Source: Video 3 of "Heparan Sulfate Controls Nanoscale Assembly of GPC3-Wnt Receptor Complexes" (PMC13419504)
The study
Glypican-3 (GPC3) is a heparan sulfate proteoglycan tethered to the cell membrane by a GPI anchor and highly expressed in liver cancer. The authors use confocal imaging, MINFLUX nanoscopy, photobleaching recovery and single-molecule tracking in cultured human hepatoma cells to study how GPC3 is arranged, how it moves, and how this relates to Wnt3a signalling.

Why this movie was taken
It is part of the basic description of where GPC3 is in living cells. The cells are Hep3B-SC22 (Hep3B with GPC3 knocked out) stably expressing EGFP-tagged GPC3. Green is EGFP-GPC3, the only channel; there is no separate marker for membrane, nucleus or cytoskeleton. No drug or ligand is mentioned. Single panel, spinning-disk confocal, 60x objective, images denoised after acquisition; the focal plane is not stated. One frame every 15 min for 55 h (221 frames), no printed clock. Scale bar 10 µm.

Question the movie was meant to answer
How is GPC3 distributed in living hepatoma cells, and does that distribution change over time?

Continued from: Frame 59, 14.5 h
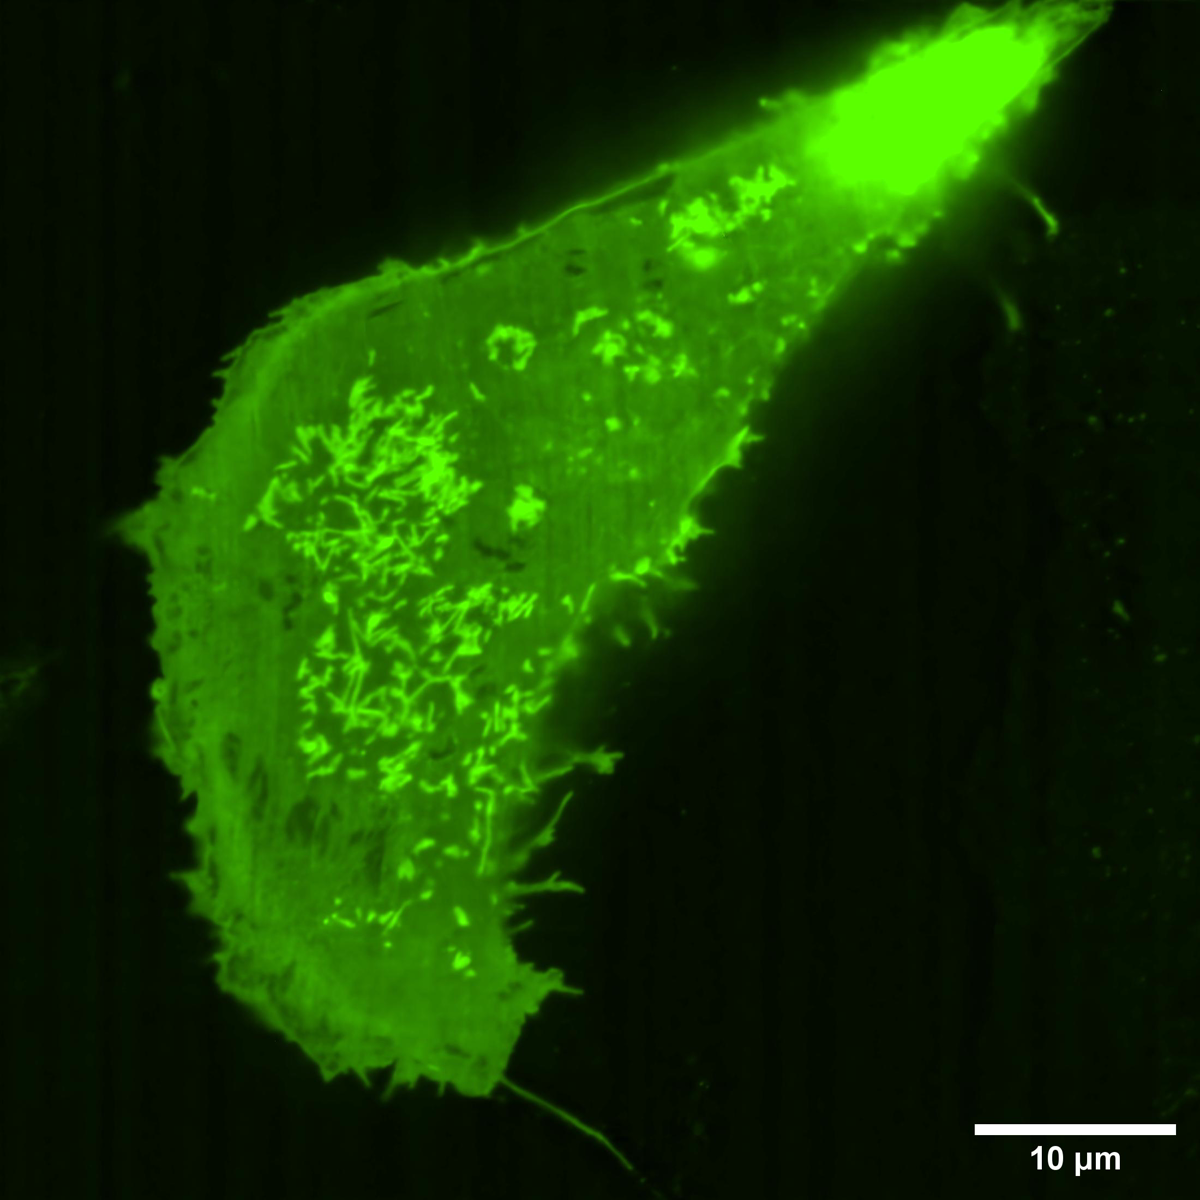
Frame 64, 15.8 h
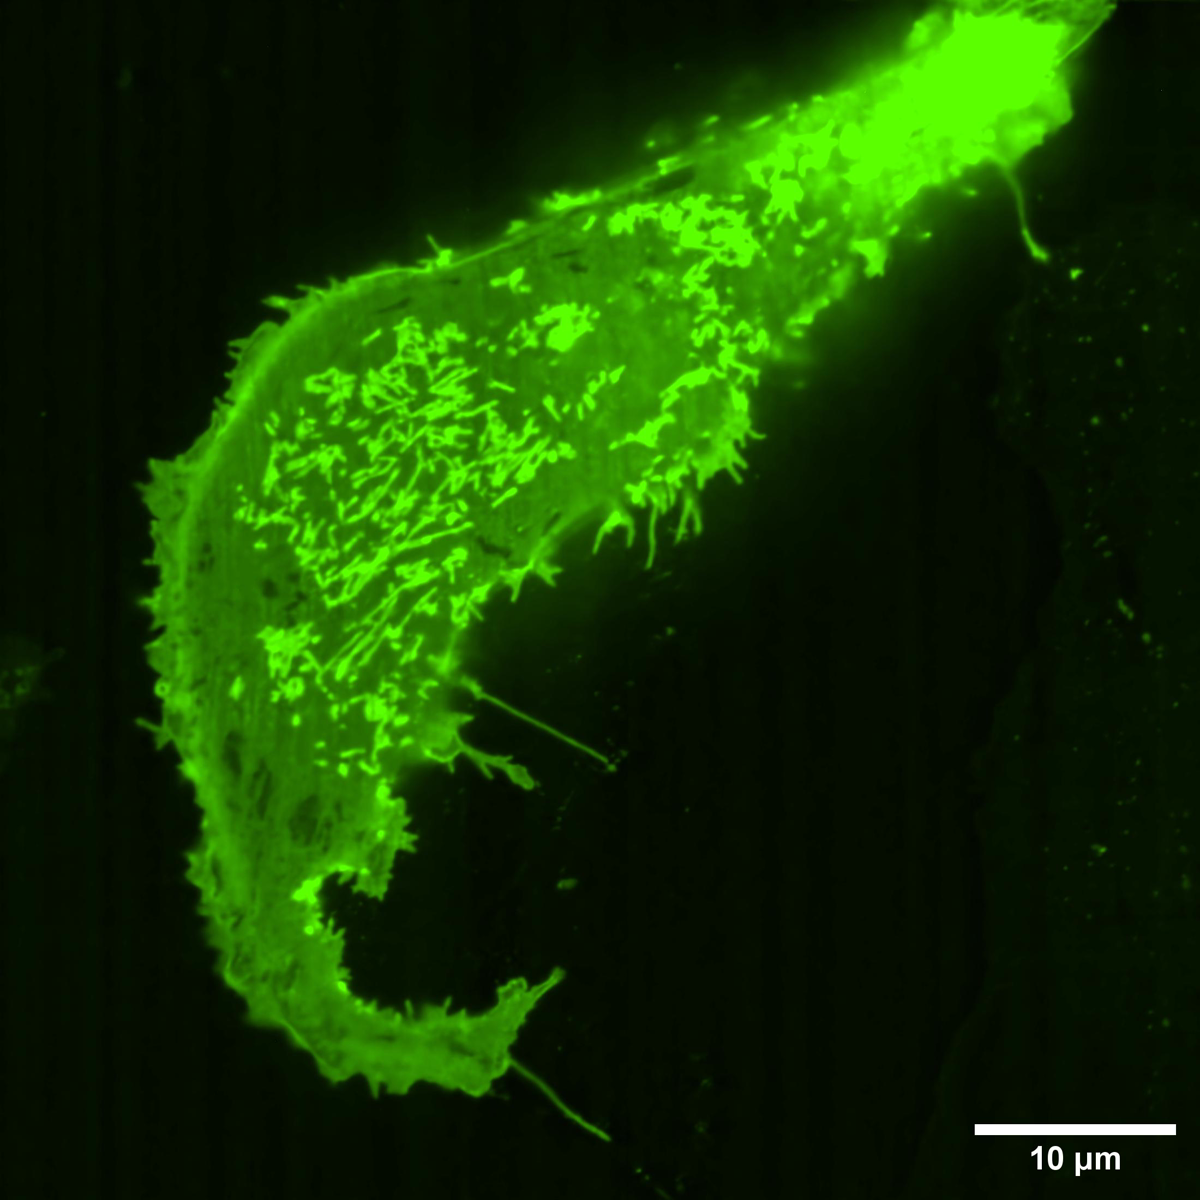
The cell gave way along its lower concave margin, turning the broad lower end into a thin hook still held at its tip. The margin dropped back about 6 µm by 14.8 h and reached some 9 µm at its deepest by 15.0 h. The notch then held, while the edge above it kept receding more slowly. That quick-then-slow course fits local adhesion failure under actomyosin tension until firmer attachments took the load. The presumed adhesion streaks did not move: they lie in the surviving flank, and the innermost sits in the stub that stayed standing beside the notch, supporting that reading.

Retraction pulled GPC3-coated fibres taut, then one lost its anchor: by 15.5 h it had shortened, leaving a small GPC3-positive remnant near its former tip. Membrane-bound GPC3 was probably torn off onto the substrate. A small lobe pushed out from this margin at 15.0 h but soon shrank.

The two mid-body rod fields merged, with many longer rods roughly parallel, perhaps folds aligned by tension. From 15.2 h rods returned beside the arm as the bulge's body-side edge thinned and broke into clusters, suggesting the bulge is giving membrane back, though local regrowth is possible.

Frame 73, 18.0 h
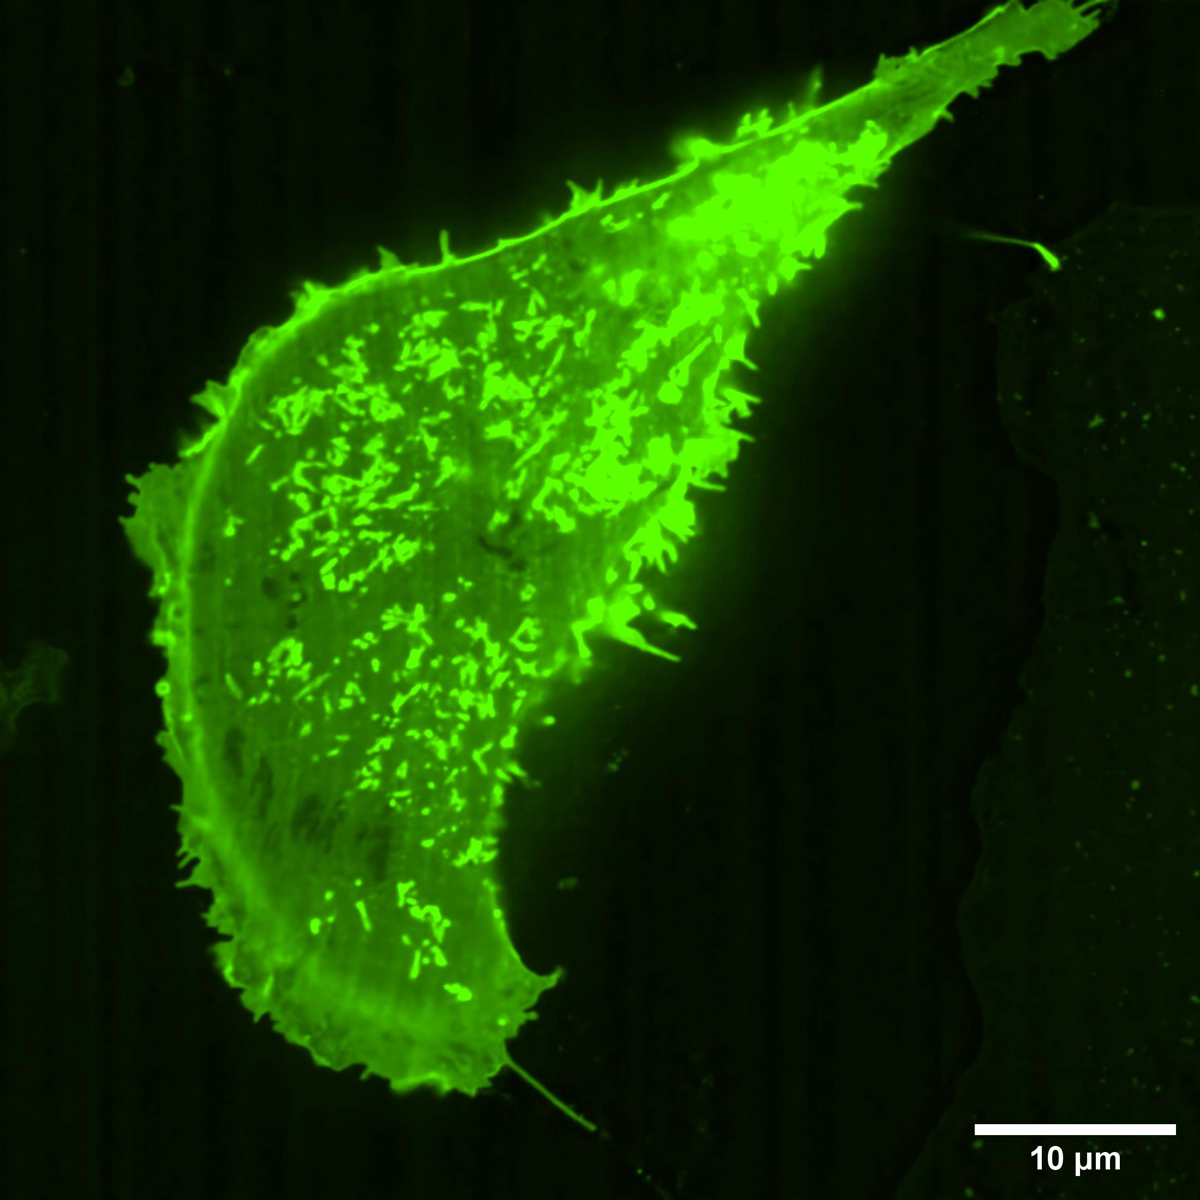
The cell is shifting its bulk back from the arm and re-spreading its lower end. The dense bulge moved about 13 µm bodyward, mostly after 17.2 h, leaving the arm thin with few rods. As it arrived, thick GPC3-coated folds crowded the adjoining margin. Moving as a unit favours a mobile mass of cytoplasm, possibly including the unmarked nucleus, under folded membrane.

The concave margin first drew in further, and the hook persisted until 17.2 h. Its notch then filled, mostly between 17.5 and 18.0 h, when the edge advanced roughly 7–9 µm, spanning up to the hook tip, which never moved. Rods followed into the new area. Cytoplasmic pressure and membrane released from the bulge may have helped actin refill the gap; the timing fits but does not prove it.

Fibres stayed stuck at their outer ends while their cell-side stalks blurred, probably rising to a cell edge above the focal plane. That supports a plane near the substrate, weakening my upper-surface reading of the rods. The flank and central streaks kept their positions through retraction and re-spreading, so whatever makes them is more durable than the cell edge around it.

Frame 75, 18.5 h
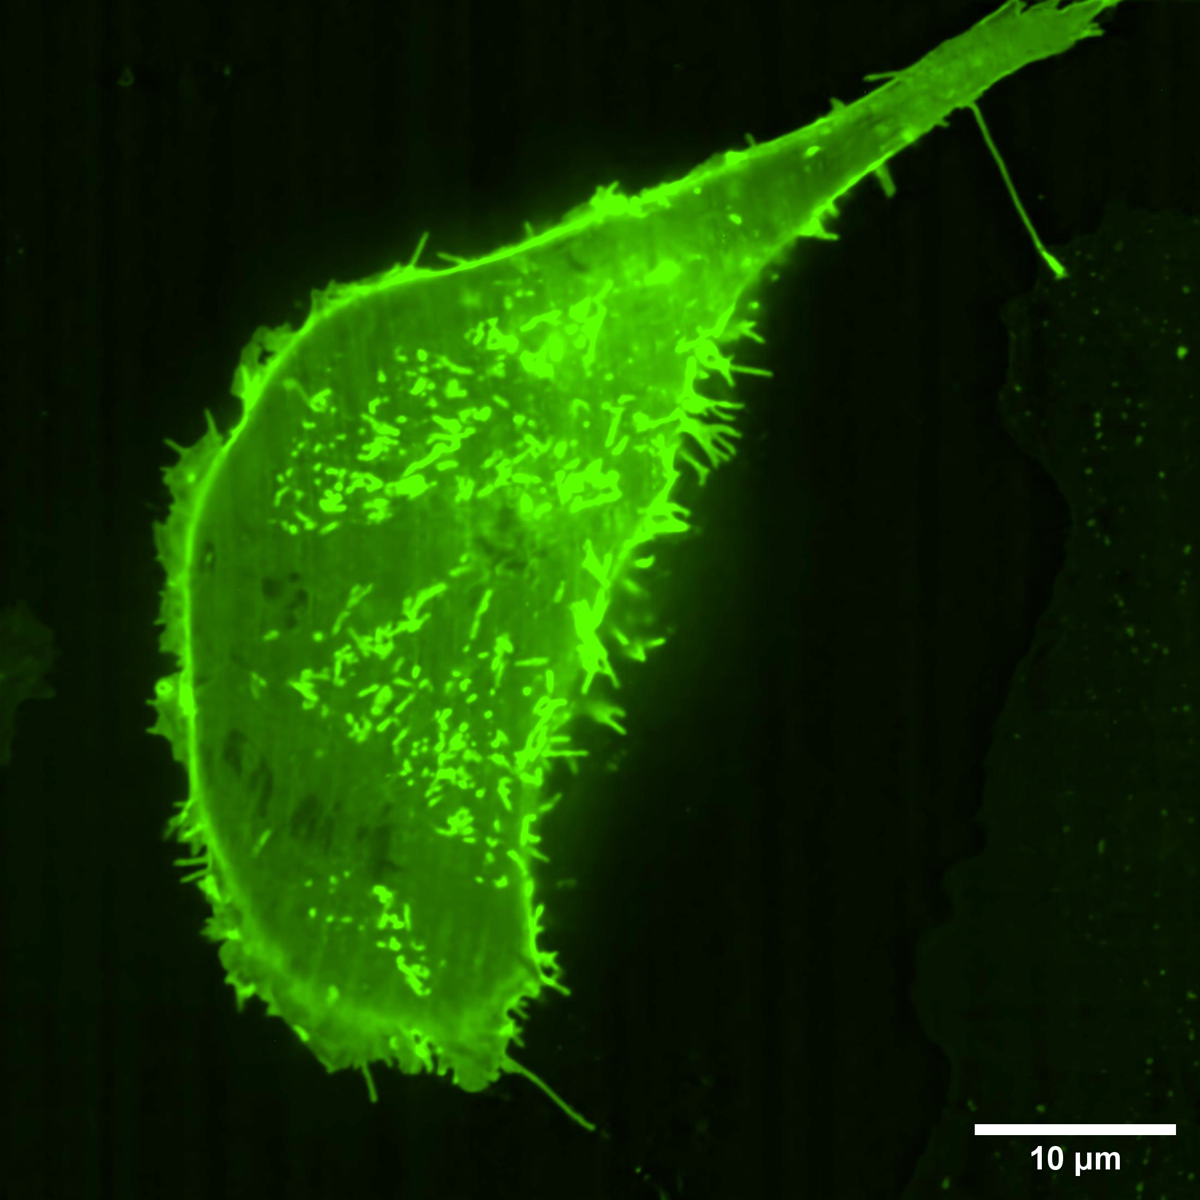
The cell has dispersed its arm bulge and pulled itself into a smoother, tauter outline. The GPC3-bright mass broke up and shrank by 18.2 h and was gone by 18.5 h, leaving diffuse haze and an arm almost free of rods. A patch about 4–5 µm wide with a small lobe appeared on the nearby concave margin at 18.2 h and vanished by the next frame, as expected for a ruffle. This rapid loss suggests the mass held much folded membrane and makes my idea that it carried the nucleus less secure. The lower concave edge advanced only about 2–3 µm while the upper part drew in similarly, so spreading alone may not account for the lost folds; endocytosis or folding above the focal plane is possible.

The arm's far end fanned out at 18.2 h, then narrowed. The anchored fibre now joins it and has become straight, presumably under tension. The flank streaks remain in place, so the tightening cell is probably still firmly attached there.

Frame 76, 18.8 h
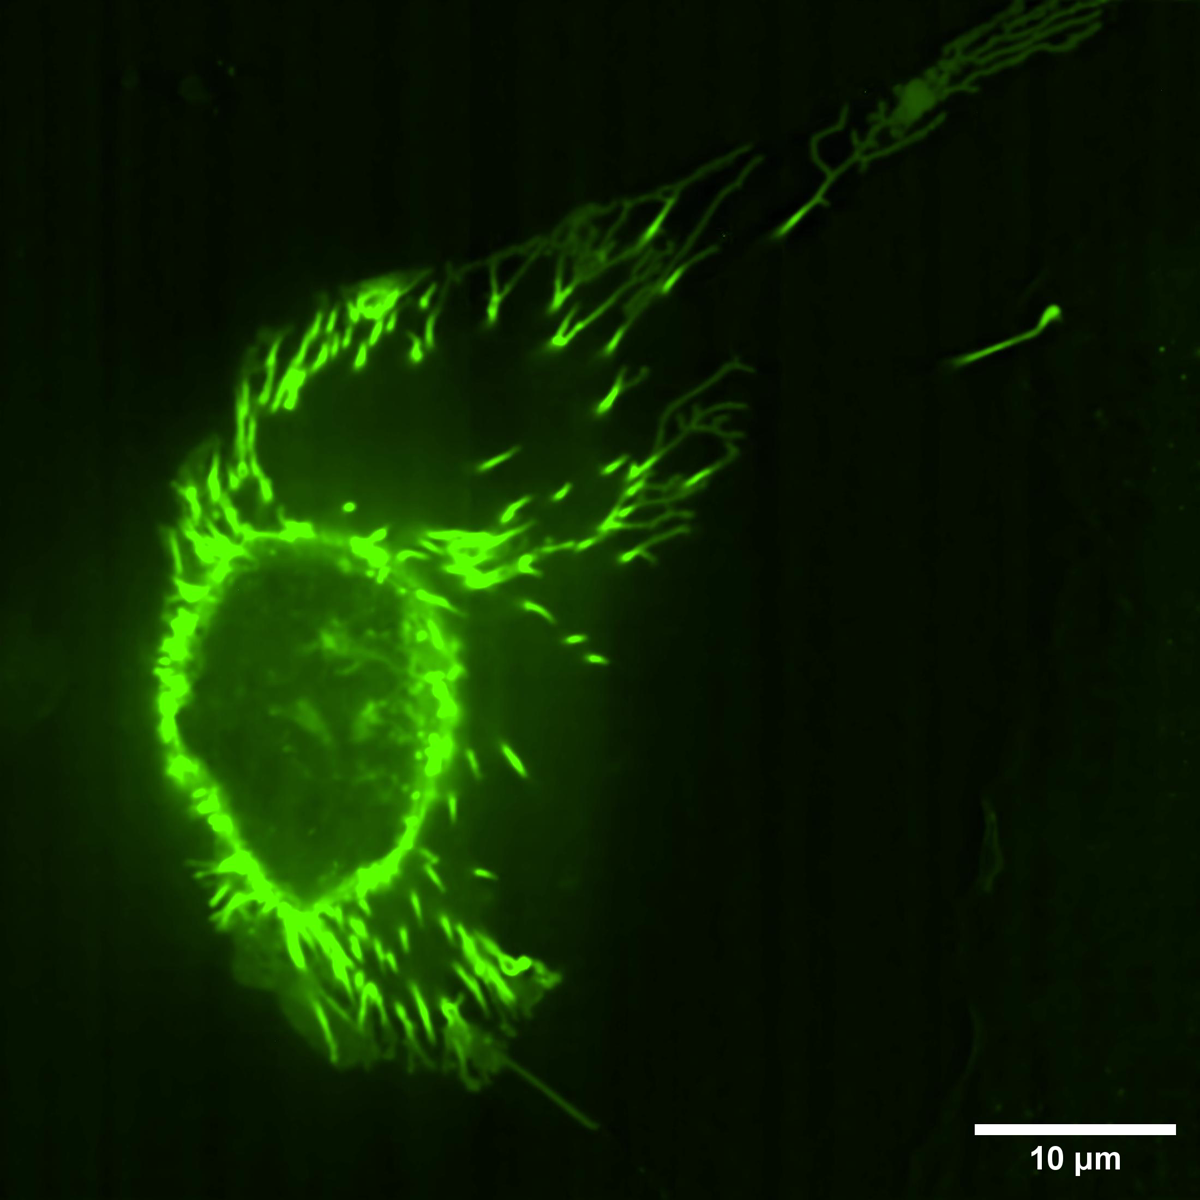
The cell has abruptly rounded up, probably to enter mitosis. Within 15 min its sheet and arm withdrew to a body about 15 by 19 µm in this plane, and the adhesion streaks vanished, as expected when adhesions disassemble and the cortex contracts. In other cells this rounding depends on RhoA-driven cortical tension and osmotic swelling, with retraction fibres guiding later respreading.

GPC3-coated fibres and branched membrane strands now trace the old outline. Many brighten and cut off on their cell-side ends, probably as they rise to a taller body whose haze surrounds the footprint; this strengthens the near-substrate reading. The isolated fibre beyond the arm swung to point toward the body. Crowded GPC3-bright folds rim the cell, probably storing spare membrane, while vague internal patches could be underside folds or secretory compartments.

Without a DNA marker, detachment, stress or early death remains possible. The dim neighbour faded too, so a shared disturbance or focus change cannot be excluded.

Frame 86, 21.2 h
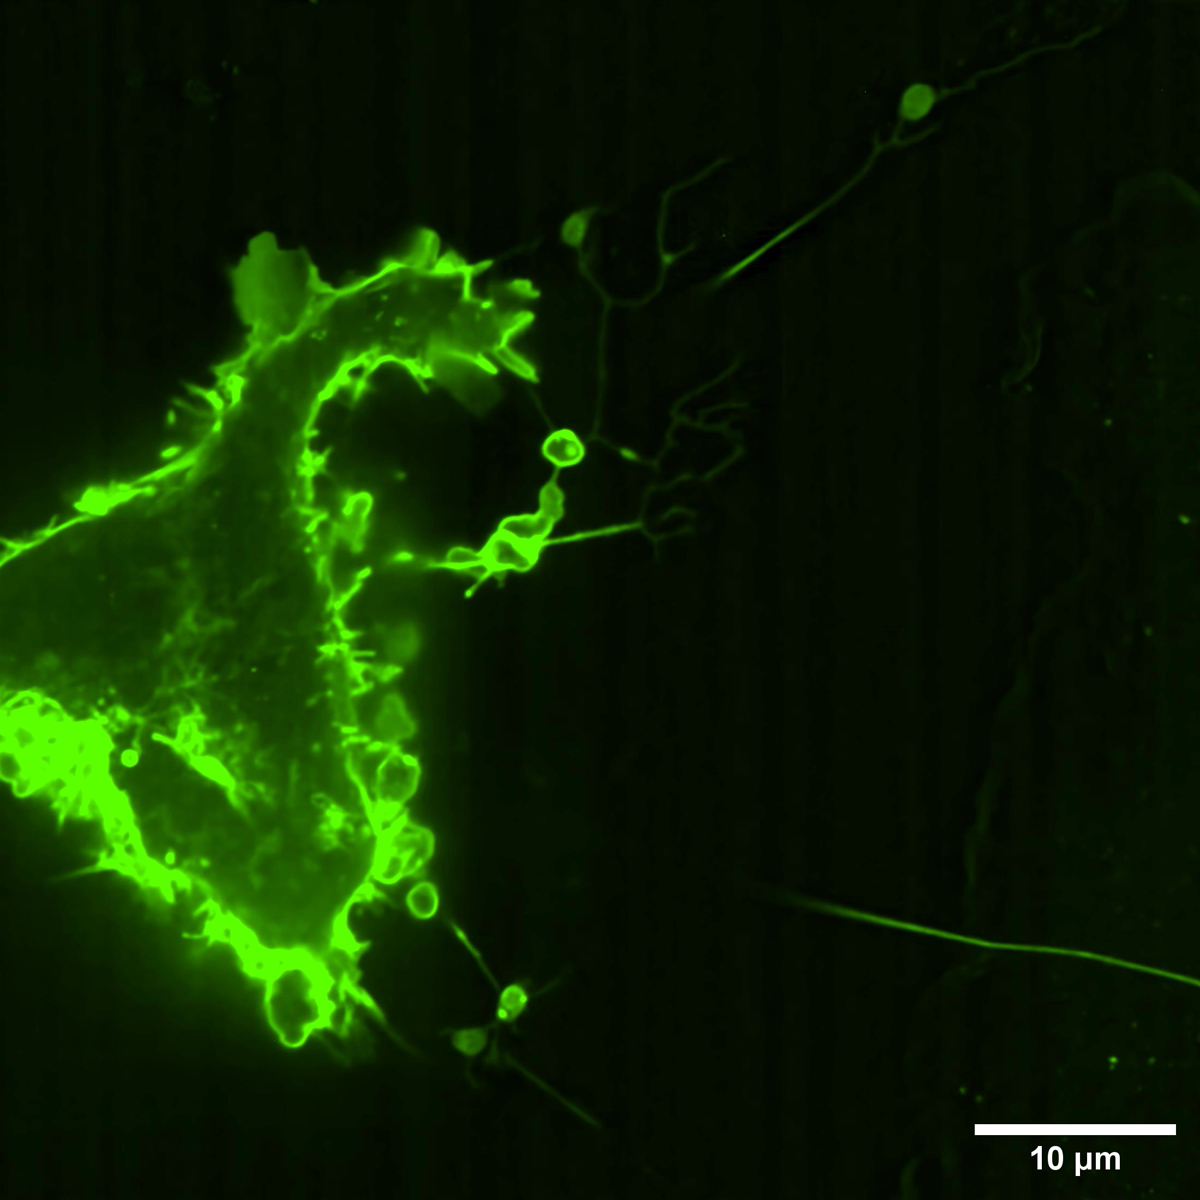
The cell stays rounded for at least 1.75 h, then blebs and respreads rapidly, which makes early death unlikely and favours mitosis. Its near-substrate footprint shrinks and elongates obliquely by 20.5 h. By 20.8 h smooth GPC3-lined lobes, one about 11 µm long, have burst from it; in other cells blebs release cortical pressure during cytokinesis and mitotic exit. By 21.2 h it is broadly spread out of view, with few rods inside, probably because spreading used up its stored folds. No furrow or second daughter is resolved, so division remains unproven, and detachment and reattachment stay possible.

The new upper arm follows the old flank, consistent with retraction fibres guiding respreading. The fibres left behind thinned, and several swelled into hollow GPC3-coated bodies about 1–2 µm wide, some present from 19.2 h. They resemble migrasomes, though membrane tension beading is possible; either could leave GPC3 outside the cell. The isolated fibre drifted off by 20.5 h; the long process seen opposite probably belongs to another cell.

